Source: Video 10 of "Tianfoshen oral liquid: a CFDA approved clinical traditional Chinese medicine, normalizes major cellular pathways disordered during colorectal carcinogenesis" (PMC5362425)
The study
The authors take Tianfoshen oral liquid (TFS), a Chinese medicine made from eight ingredients and used clinically for non-small cell lung cancer, and test what it does to human colorectal cancer cells in culture and as tumours in mice.

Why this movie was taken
It is part of the basic cell growth assay. If it is Video 10, it shows SW480 human colorectal cancer cells in medium with 2.63 mg/ml TFS; a separate video shows them without TFS. Cells in a 96-well plate were imaged in an IncuCyte ZOOM by phase contrast, with no fluorescent marker. Single panel, one scan per hour; the printed clock runs from day 0, 0:00 to day 2, 0:00. Field 2.40 x 1.80 mm, scale bar 500 µm.

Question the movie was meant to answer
How do the number, shape and coverage of the cells behave over 48 h under this condition?

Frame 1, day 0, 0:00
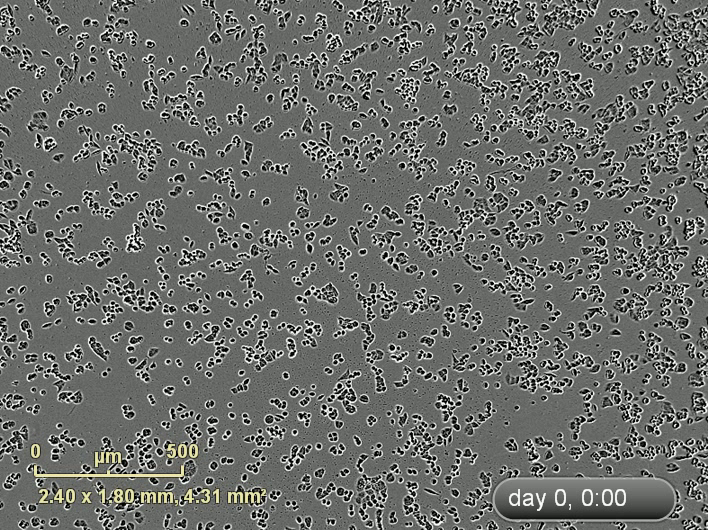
These are human colorectal cancer cells growing as an adherent culture, probably SW480 in medium with TFS, though neither the line nor the treatment is certain. Such cells normally grip the plastic through integrins, spread by pushing out actin-rich edges, and hold their neighbours through cadherin junctions, which are probably weak in SW480 because APC loss lowers surface E-cadherin (PMC7561197). They round up to divide, and their daughters fill the gaps. In SW480, loss of APC and mutant KRAS are known to keep growth signalling on, so an unhindered population should divide once or more in 48 h. The experiment asks whether this condition lets cells spread and multiply, merely stalls them, or makes them shrink, detach and die.

At the start the population is attached or settling but well short of confluent, covering about a third of the plastic. Most cells are compact, with bright phase halos that indicate thick, poorly spread bodies, while a minority are already flattened, angular or spindle-shaped. Many sit in pairs, chains and small clusters, which could reflect incomplete dissociation at plating, early cell contacts or recent divisions. Seeding is uneven, with denser groups toward one side and open plastic elsewhere. Rounding alone cannot separate recent plating, mitosis and early toxicity; whether these cells flatten over the next hours will help decide.

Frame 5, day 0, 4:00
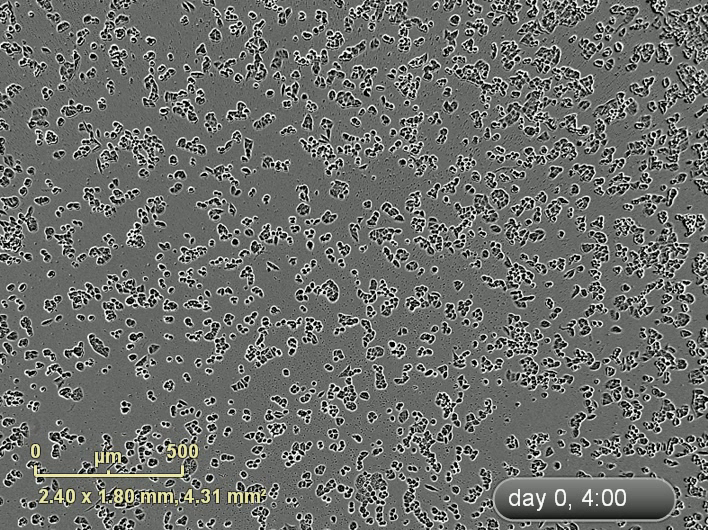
Over these four hours the cells stay anchored and fill out slightly as a population: the area they cover rises from about 31% to 32.5% of the plastic. Most remain compact with bright halos, and nearly every group can be followed from hour to hour, so they are gripping rather than drifting. Groups across the field come to share smoother outer edges, probably as neighbours flatten a little against each other and cortical actomyosin tension evens out the border. Cadherin contacts may contribute, although they are known to be weak in APC-mutant lines such as SW480 (PMC7561197). A few already spread cells change shape, so their cytoskeletons are still active.

The small rise fits slow spreading, cell growth, a few divisions, or all three. Persistent rounding is not yet a sign of toxicity: in the study's apparently matched untreated movie the cells are just as compact at this stage and gain cover by a similar fraction. A compact growth habit therefore explains the shape well. There is no wave of detachment or fragmentation, and four hours is too short to judge proliferation.

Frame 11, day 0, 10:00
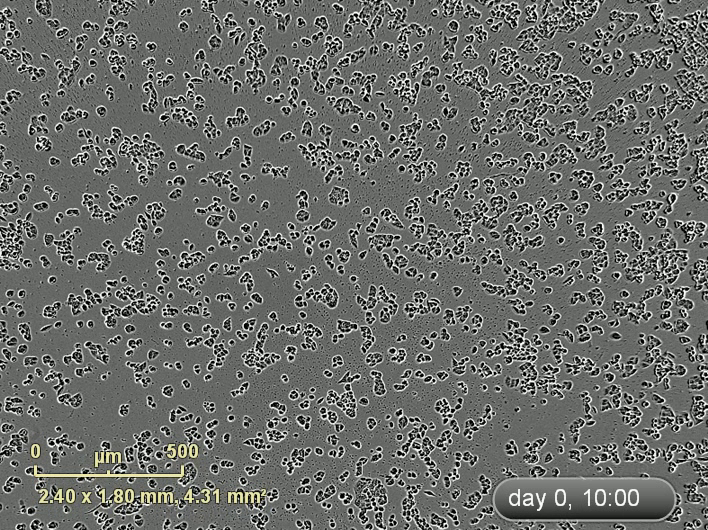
Ten hours in, the population is still anchored and has kept filling out slowly, from about 32.5% to 34% of the plastic, without colonising the bare gaps. The same chains and clusters keep their places, and many have fuller, smoother-edged outlines than six hours ago, which probably reflects cells spreading a little against their neighbours, enlarging, or dividing within the group. One isolated pair in the sparse region shows four compact lobes at 7 to 8 h and then merges into a single smooth, round body by 9 h. Division followed by renewed spreading would produce that sequence, though rearrangement of cells already present cannot be excluded.

Cells are therefore still active, but the pace is slow. In the apparently matched untreated movie, cover grows from a lower start to about 33% by the same hour, a distinctly larger fractional gain. Ten hours is still shorter than a typical cell cycle for these lines. Fine particles become more noticeable between the cells. They accumulate at least as fast in that untreated culture, where cells thrive, so they are more likely vesicles, secreted matter or settled medium components than a sign of death or a TFS precipitate.

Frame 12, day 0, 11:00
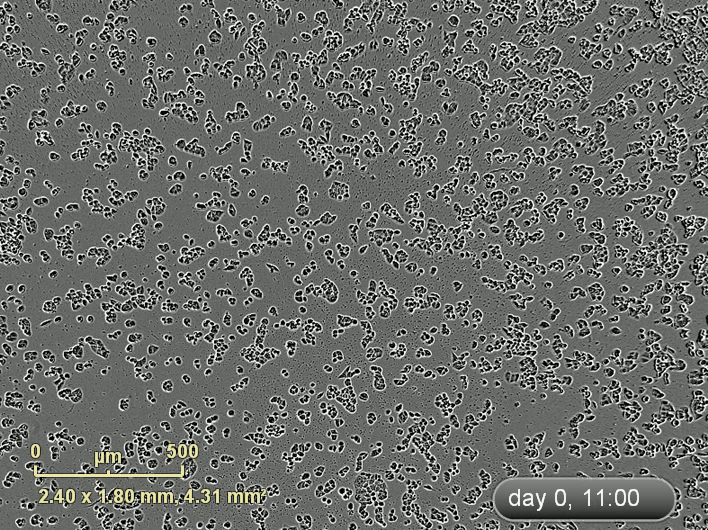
The population stays essentially unchanged over this hour: the cells keep their grip on the plastic and on each other, without spreading or visibly multiplying. Individual clusters, including compact rosette-like ones and a long thin process in the denser region, keep their shape and their neighbours. Only a few angular cells alter their outline slightly, so cytoskeletal remodelling is slow and local. Stable anchorage alongside rounded bodies suggests that adhesions are holding while protrusion is weak, whether by habit of the line or because of treatment.

The lack of obvious divisions is weak evidence of arrest. A cycling population should put a few percent of its cells through mitosis each hour, but cells that are already round and bright would hide mitotic rounding at hourly scans. The fine particles persist between the cells, so they are less likely to be a passing focus effect, yet cell bodies remain whole and their source is still unclear.

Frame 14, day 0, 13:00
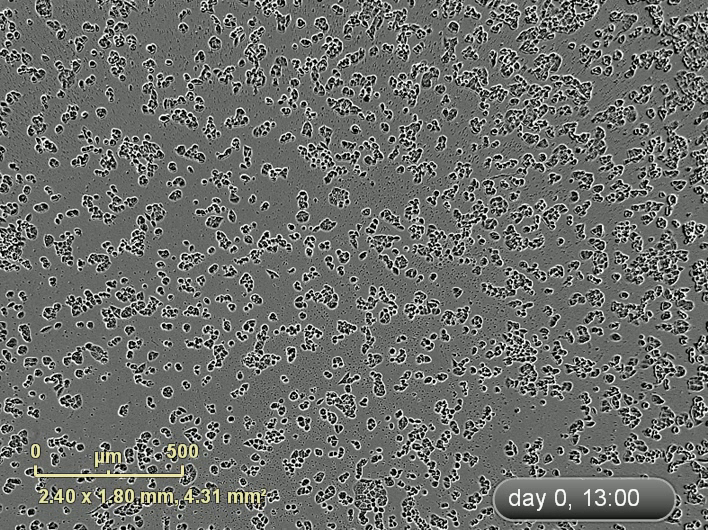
Over these two hours the population stays in its anchored, compact state, covering about 34% of the plastic, barely more than at 11 h. Nearly every chain, rosette and isolated cell keeps its place and neighbours, so attachments to the plastic and between cells are still holding, and the bare plastic between groups is not being colonised. Remodelling is confined to small contact changes. In one broad cluster, a smooth-edged part becomes more lobed, with its cells standing out individually. That probably reflects local rounding or a loosening of shared contacts, and it shows that the earlier smoothing is neither uniform nor one-way.

A few angular and spindle-shaped cells persist with almost fixed outlines, which suggests little protrusive activity even in cells that have spread. At 13 hours, whole cell bodies without detachment fit restraint of growth better than rapid killing. The habit of the line explains the compact shape but less well the slow pace: cover has risen by about a tenth since the start, against about a third in the apparently matched untreated culture. That difference points toward the medium, although it comes from one well of each.

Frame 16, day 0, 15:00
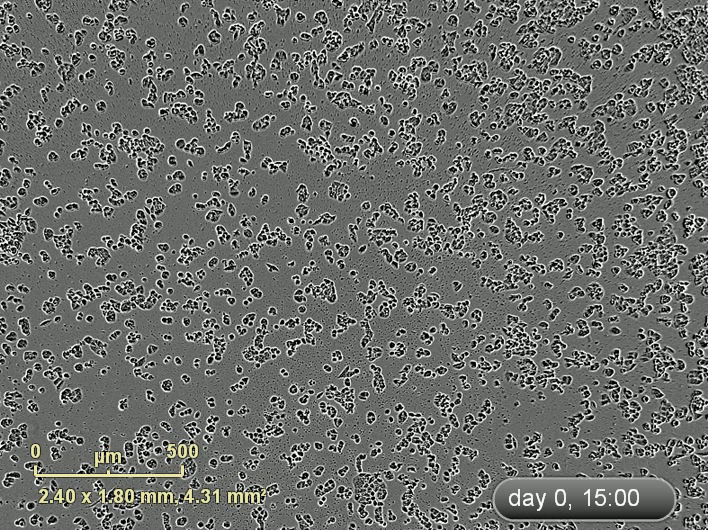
The population stays anchored and compact through these two hours, with no net spreading or clear gain in cell number, but a few groups are still remodelling. One cluster beside the open central plastic draws its separate lobes into a denser block with a straighter edge, and a rounded group in the denser region becomes narrower and more elongated. Cortical actomyosin pulling through cell-cell contacts is the likely cause, though cells shifting over one another would look similar. An angular cell also lengthens slightly toward its pointed end, so some protrusion or polarised contraction persists.

These changes show that at least some cells remain mechanically active, which argues against a uniformly dead or fixed population. The rosettes and the long thin process hold their form, and cell bodies do not detach in numbers. At 15 hours, restrained spreading and growth remains the best description, with its cause unresolved.

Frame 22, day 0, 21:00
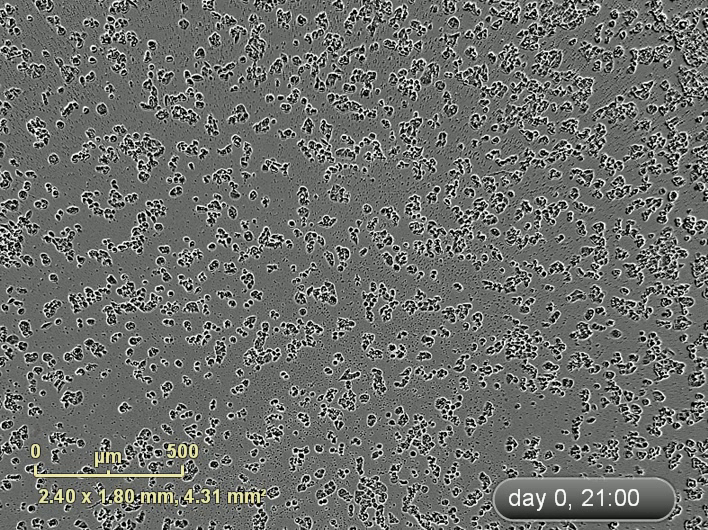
The population has stopped gaining ground by 21 hours, holding at about 34% of the plastic, and some groups are now contracting. Most chains and clusters remain anchored in place, but the straight-edged block beside the open central plastic rounds up over the first few hours and then becomes smaller and more lobed. The nearby rosette also loses some of its outline, and an angular cell just below it pulls into a more compact shape. Cortical actomyosin contraction with weakening grip on the plastic is a likely cause; cell shrinkage during injury would look similar. The tightening seen at 15 hours was therefore temporary in that block, not a step toward a stable epithelial sheet.

One isolated cell in the denser region takes the opposite course: from a compact, bright-edged dome it becomes a rounder, flatter disc, and its halo weakens between about 16 and 20 h. Slow flattening or swelling would explain it. In the apparently matched untreated culture, cover has reached about half the plastic by this hour, so the arrest here is now far outside the habit of the line. Without widespread detachment or clear fragmentation of whole cells, the movie supports stalled net growth with local deterioration, not rapid killing, though balanced division and loss could also keep cover flat.

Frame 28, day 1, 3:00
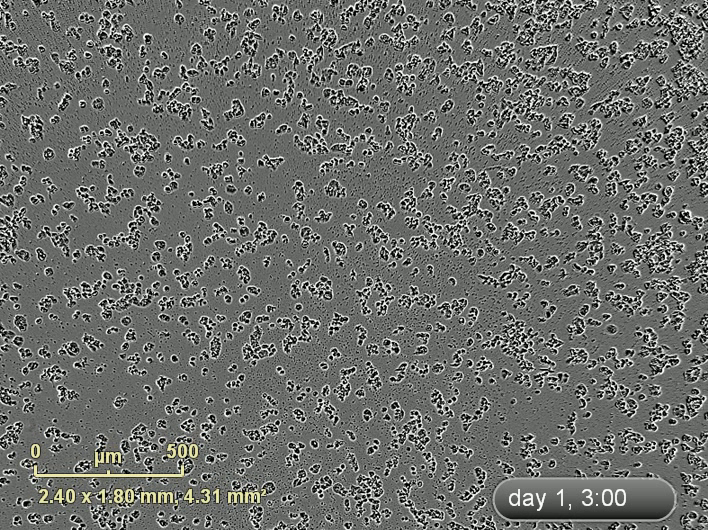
The population begins to lose ground between 21 and 27 hours: covered area slips from about 34% to 32% of the plastic, and outlines across much of the field become rougher and more lobed. Chains, rosettes and large clusters keep their places and neighbours, so this is shrinkage in place, not departure. Contraction with weakening adhesion, blebbing, or loss of cell volume would all produce it, and phase contrast cannot choose between them. The lines in this study commonly double in roughly a day or somewhat longer, so a falling cover at this age is good evidence of restrained net growth, although some division balanced by loss remains possible.

Two isolated bodies do not shrink. The round disc in the denser region, already flat with a weak halo at 21 h, keeps a dark interior and stays put. Its change came slowly over many hours, which fits gradual flattening or swelling better than sudden membrane rupture. In the sparse region the smooth body that was a pair at the start keeps widening, with several dark patches inside, so it is probably a small colony or a giant cell that can still spread.

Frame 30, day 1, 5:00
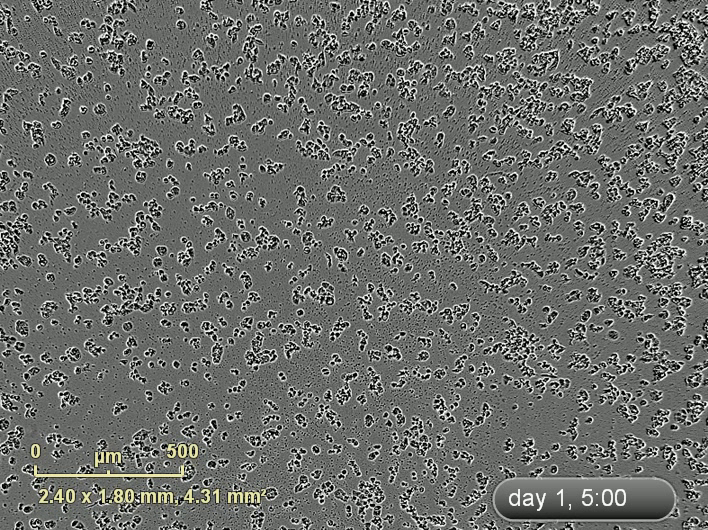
The population stays anchored at 29 hours, and its cover continues to edge down, from about 32% to 31% of the plastic, with no general spreading. Chains, spindle-shaped cells and the long thin process in the denser region keep their positions and neighbours, so most attachments are still holding while the groups draw in and roughen. The small displacement shared by every cell in the last hour is stage repositioning, not migration. Within any one large cluster the change over two hours is too small to separate active contraction from slight focus differences; the loss is clear only when the whole field is added up.

The round disc in the denser region persists with a weak halo, a dark interior and no protrusive edge. A membrane that had ruptured would be expected to leave a pale ghost, so this is more likely a flattened or swollen but still intact cell, although phase contrast alone cannot prove it. Restrained net growth with gradual, field-wide shrinkage is the best description.

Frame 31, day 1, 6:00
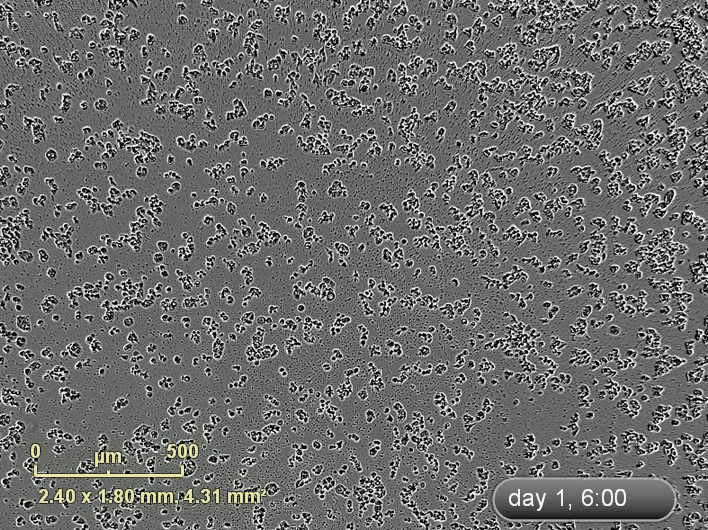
The population stays anchored and compact for another hour, with no spreading into the bare plastic. Chains, angular cells, the long thin process and the large lobed cluster in the denser region keep their form and neighbours once the small shift shared by the whole field, which is stage repositioning, is discounted. Differences inside the clusters are too slight to separate cortical contraction from focus.

The disc in the denser region also stays in place with its weak halo and dark interior, neither recovering a compact shape nor fading to a ghost, so it gives no evidence of lysis. At 30 hours most attachments evidently still hold, but holding on does not prove that every cell is alive, because dying cells can stay stuck to the plastic. Stalled net growth remains the best description.

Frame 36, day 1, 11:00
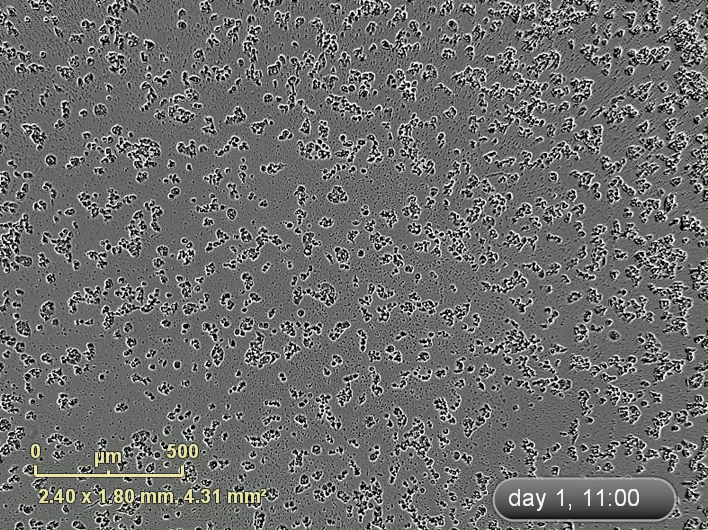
The cells show almost no migration through 35 hours: over these five hours groups shift typically by less than about 3 µm once stage repositioning is discounted, and chains, clusters and isolated cells keep the same neighbours. Even a slow crawl of 10 µm per hour would carry a cell about 50 µm, several cell widths, yet the bare plastic gains no obvious colonists. Motile cells need actin-driven protrusion coupled to the making and release of integrin adhesions, so that cycle is probably weak here. A sedentary line is not the reason, because groups in the apparently matched untreated culture rearrange within a few hours. Treatment or loss of viability fits better.

Fixed position does not mean fixed shape. Group outlines change over five hours at least as much as they did in the first half-day, and total cover slips from about 30% to 29%, so cells are still being remodelled in place, actively or by slow shrinkage. The widening body in the sparse region continues to expand, while the disc in the denser region stays flat and dark-centred. A viability marker would be needed to tell quiescent cells from dying ones still stuck down.

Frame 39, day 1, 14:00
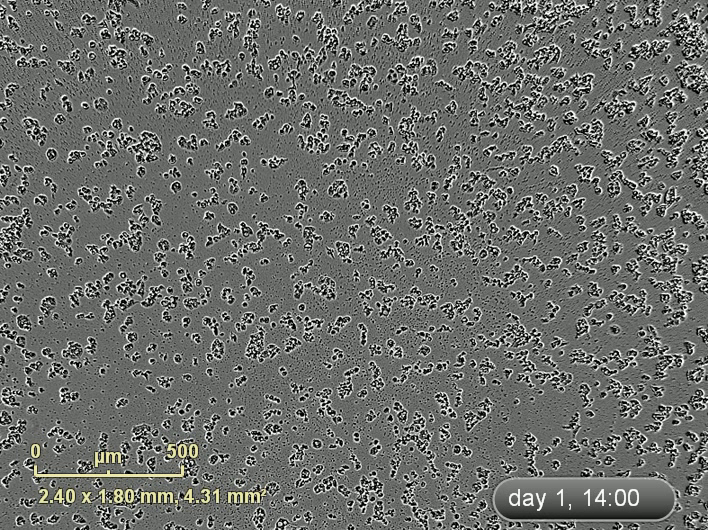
The population remains anchored and compact through 38 hours, with no clear gain in cell number and no spreading into the bare plastic. The clearest event is in the large lobed cluster in the denser region. Between 35 and 36 hours its crowded cells separate into smaller lobes with a gap between them, and this looser arrangement persists to 38 hours while the neighbouring chains keep their form. Weakened cell-cell contacts or shrinkage of individual cells could open such a gap; a slight focus change may exaggerate it, but would be expected to affect nearby groups too. The separated lobes stay close together, so this looks like reduced cohesion rather than dispersal by migration.

The flat disc nearby also changes: by 38 hours its dark interior has begun to draw into an irregular clump inside the pale rim. Retraction or condensation of the cell body would explain it. Total cover holds near 30%, so the earlier shrinkage has levelled off. Local loosening without outward growth fits slow deterioration within a stalled population, but does not show that the loosened cells are dying.

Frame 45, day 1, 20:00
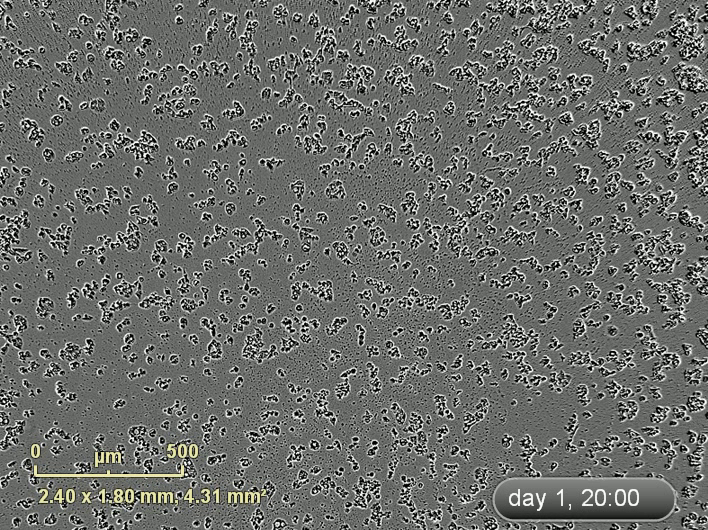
The population stays anchored and does not expand through 44 hours, holding at about 30% of the plastic, but a few groups in the denser region are still changing shape. A smooth-edged part of one chain near the crowded margin draws in over the first few hours and ends as a shorter, more lobed group. A large cluster farther along that margin also takes on a rounder outline. Residual actomyosin contraction pulling through cell-cell contacts would explain both, but passive shrinkage with loosening attachment to the plastic could look similar.

This reshaping adds no clear spread area, and most neighbouring groups keep their places once the small stage shift is discounted. The flat disc keeps its pale rim while its dark interior stays drawn into an irregular clump, so the cell body has retracted or condensed within its former outline. One exception still spreads: the smooth body in the sparse region is now wider than at 38 hours and touches its neighbour. There is no mass detachment, and the fraction of living cells cannot be judged without a viability marker.

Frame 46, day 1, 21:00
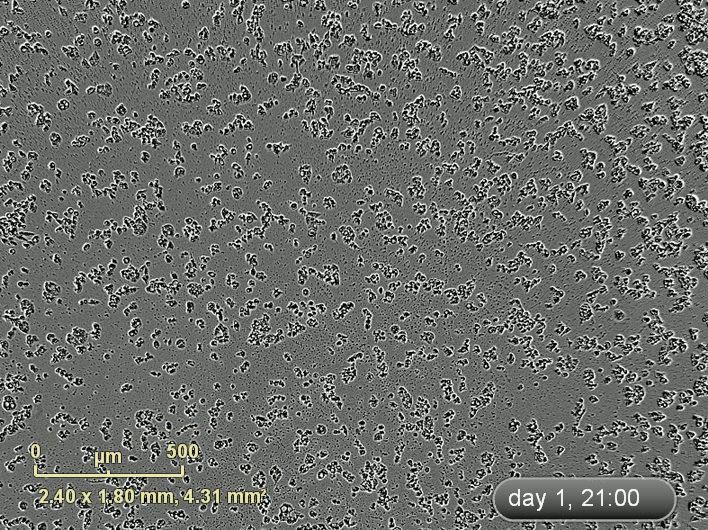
The cells stay attached and compact at 45 hours, with no visible spreading, migration or gain in number. The whole field jumps by nearly 60 µm, but isolated cells, chains and clusters all move together and keep their spacing, so this is stage repositioning, not crawling or detachment. The long thin process, the angular cells and the rosettes keep their form and neighbours. The large lobed cluster in the denser region stays loosened, and small differences in its outline and in nearby groups are too slight to separate contraction from focus.

The flat disc travels with its neighbours and keeps its pale rim and clumped interior, so it remains stuck to the plastic whether or not it is alive. The reshaping seen up to 44 hours does not clearly continue here, so any deterioration is slow and patchy. Stalled net growth remains the best reading, with viability unresolved.

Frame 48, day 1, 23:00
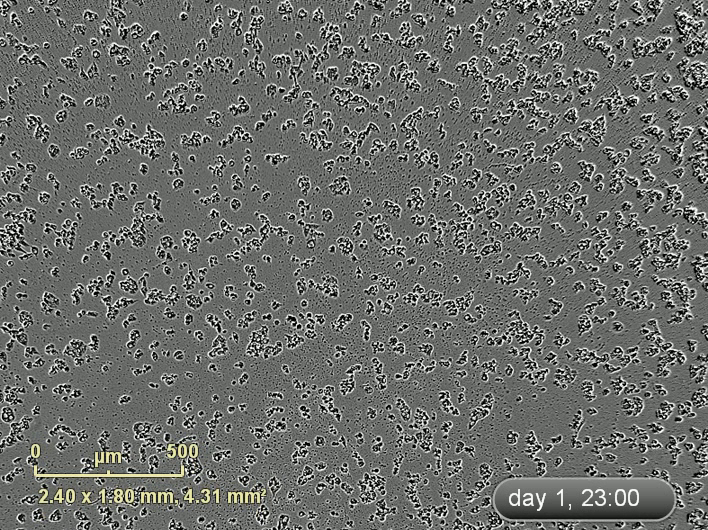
The cells stay attached and compact at 47 hours, with no visible gain in number and no spreading into the bare plastic. Isolated cells, chains and clusters keep their neighbours and spacing after the shared stage shift is discounted. The long thin process and the angular groups in the denser region also persist. Small differences in cluster outline are too slight to show new contraction or loosening, so the reshaping seen up to 44 hours has not clearly resumed.

Contact inhibition is unlikely to explain the stall, because most groups still border open plastic, and APC- and KRAS-mutant lines such as SW480 are known to be poorly restrained by crowding. Weak spreading, a growth block, or death without detachment fit better. A thin process can outlast its cell's activity, so its persistence does not prove viability. Near the end of the recording, the movie supports restrained net growth, but not its cause.

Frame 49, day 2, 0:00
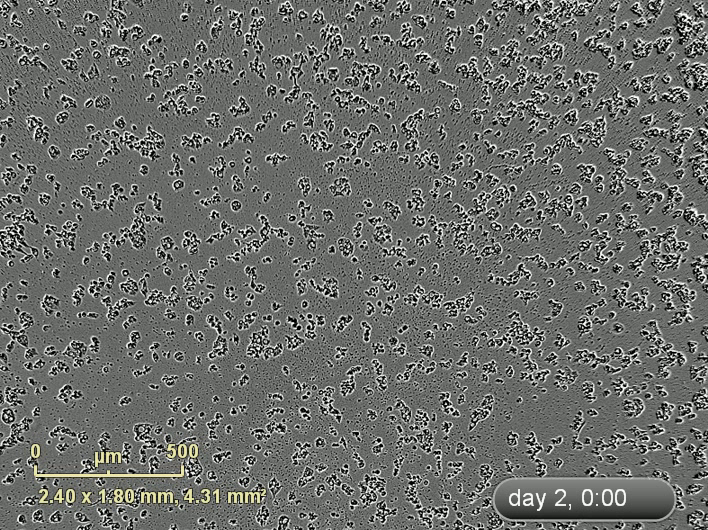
The population ends the recording at 48 hours attached, compact and not expanding. Over this last hour the chains, the rounded clusters and the tapered group beside open plastic keep their neighbours and outlines, apart from a small shift shared by the whole field, so no new contraction, division or detachment is evident.

Across two days, cover rose from about 31% to 34% by 14 hours, fell back to about 30% by 30 hours, and then stayed there, while most bodies never flattened and bare plastic remained. Cells cycling about once a day, without matching losses, would have become clearly more crowded. In the apparently matched untreated SW480 movie they did: cover went from about 27% to more than 90% over the same time. Blocked cell-cycle entry, weak adhesion signalling, or death without detachment could each produce the difference, and the early gain shows that some cells were active at first. The contrast supports TFS as the cause if the identities are right, but it rests on one well of each, and whether the cells still live needs a viability marker.

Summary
Colorectal cancer cells grow by gripping the plastic through integrins, spreading with actin-driven edges, holding neighbours through cadherins, and rounding briefly to divide. Here the cells, probably SW480 with TFS, stayed attached but showed no lasting population growth over 48 h. At 0:00 most were compact singles, pairs or chains, with a minority angular or spindle-shaped. Until about 14 h groups across the field became fuller and smoother-edged, and cover rose from about 31% to 34% of the plastic, probably through slight spreading, cell growth or a few divisions. From 15 to 21 h cover stood still while some groups contracted. From 21 to 30 h it fell to about 30% as outlines roughened almost everywhere, and it then stayed level to 48 h. The cells barely moved, though their shapes kept changing, with local loosening at 35 to 36 h. Bare plastic stayed open.

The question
The movie answers partly. Cell number shows no obvious net gain between 0:00 and 48 h, although clumping prevents a reliable count. Cells go from mixed compact and spread shapes, through fuller, smoother groups at 13 to 14 h, to rough, lobed clumps from about 29 h. Cover rises by about a tenth, falls back slightly below its start, and never approaches confluence. The study's apparently matched untreated SW480 movie starts just as compact, pulls away within the first day (about 50% cover at 21 h) and exceeds 90% at 48 h. The compact shape is therefore the habit of the line, but the arrest is not. If the identities inferred from file order and appearance are right, TFS restrains growth after a brief initial gain, without mass detachment. One well of each is not a measured effect size, and the frames cannot distinguish arrest from division balanced by death, or living cells from dead ones still attached.

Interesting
First, growth reverses: cover rises in every part of the field until 14 h and falls in nearly every part by 29 h, with smooth groups turning lobed. A slow-acting insult, nutrient loss or a late checkpoint could explain the delay. I am fairly sure of the shape change, but not of its cause. Actin and cell-cycle reporters with a caspase dye would separate contraction, arrest and apoptotic blebbing.

Second, fine particles accumulate between cells, but at least as fast in the untreated movie. That argues against both dying cells and plant-extract precipitate as the main source. Vesicles, secreted matter or medium components fit better. Cell-free wells with each medium would test this.

Third, a few isolated bodies break the pattern. One compact cell flattened slowly into a disc by about 20 h, kept a dark interior, and later drew it into a clump. One pair in the sparse region became a smooth round body that widened from about 30 to 50 µm between 18 and 48 h. The slow courses argue against sudden lysis; flattened giant cells or small resistant colonies are possible, with moderate confidence from two examples. Nuclear labelling with a membrane-integrity dye would show whether they are polyploid, multicellular or dying.

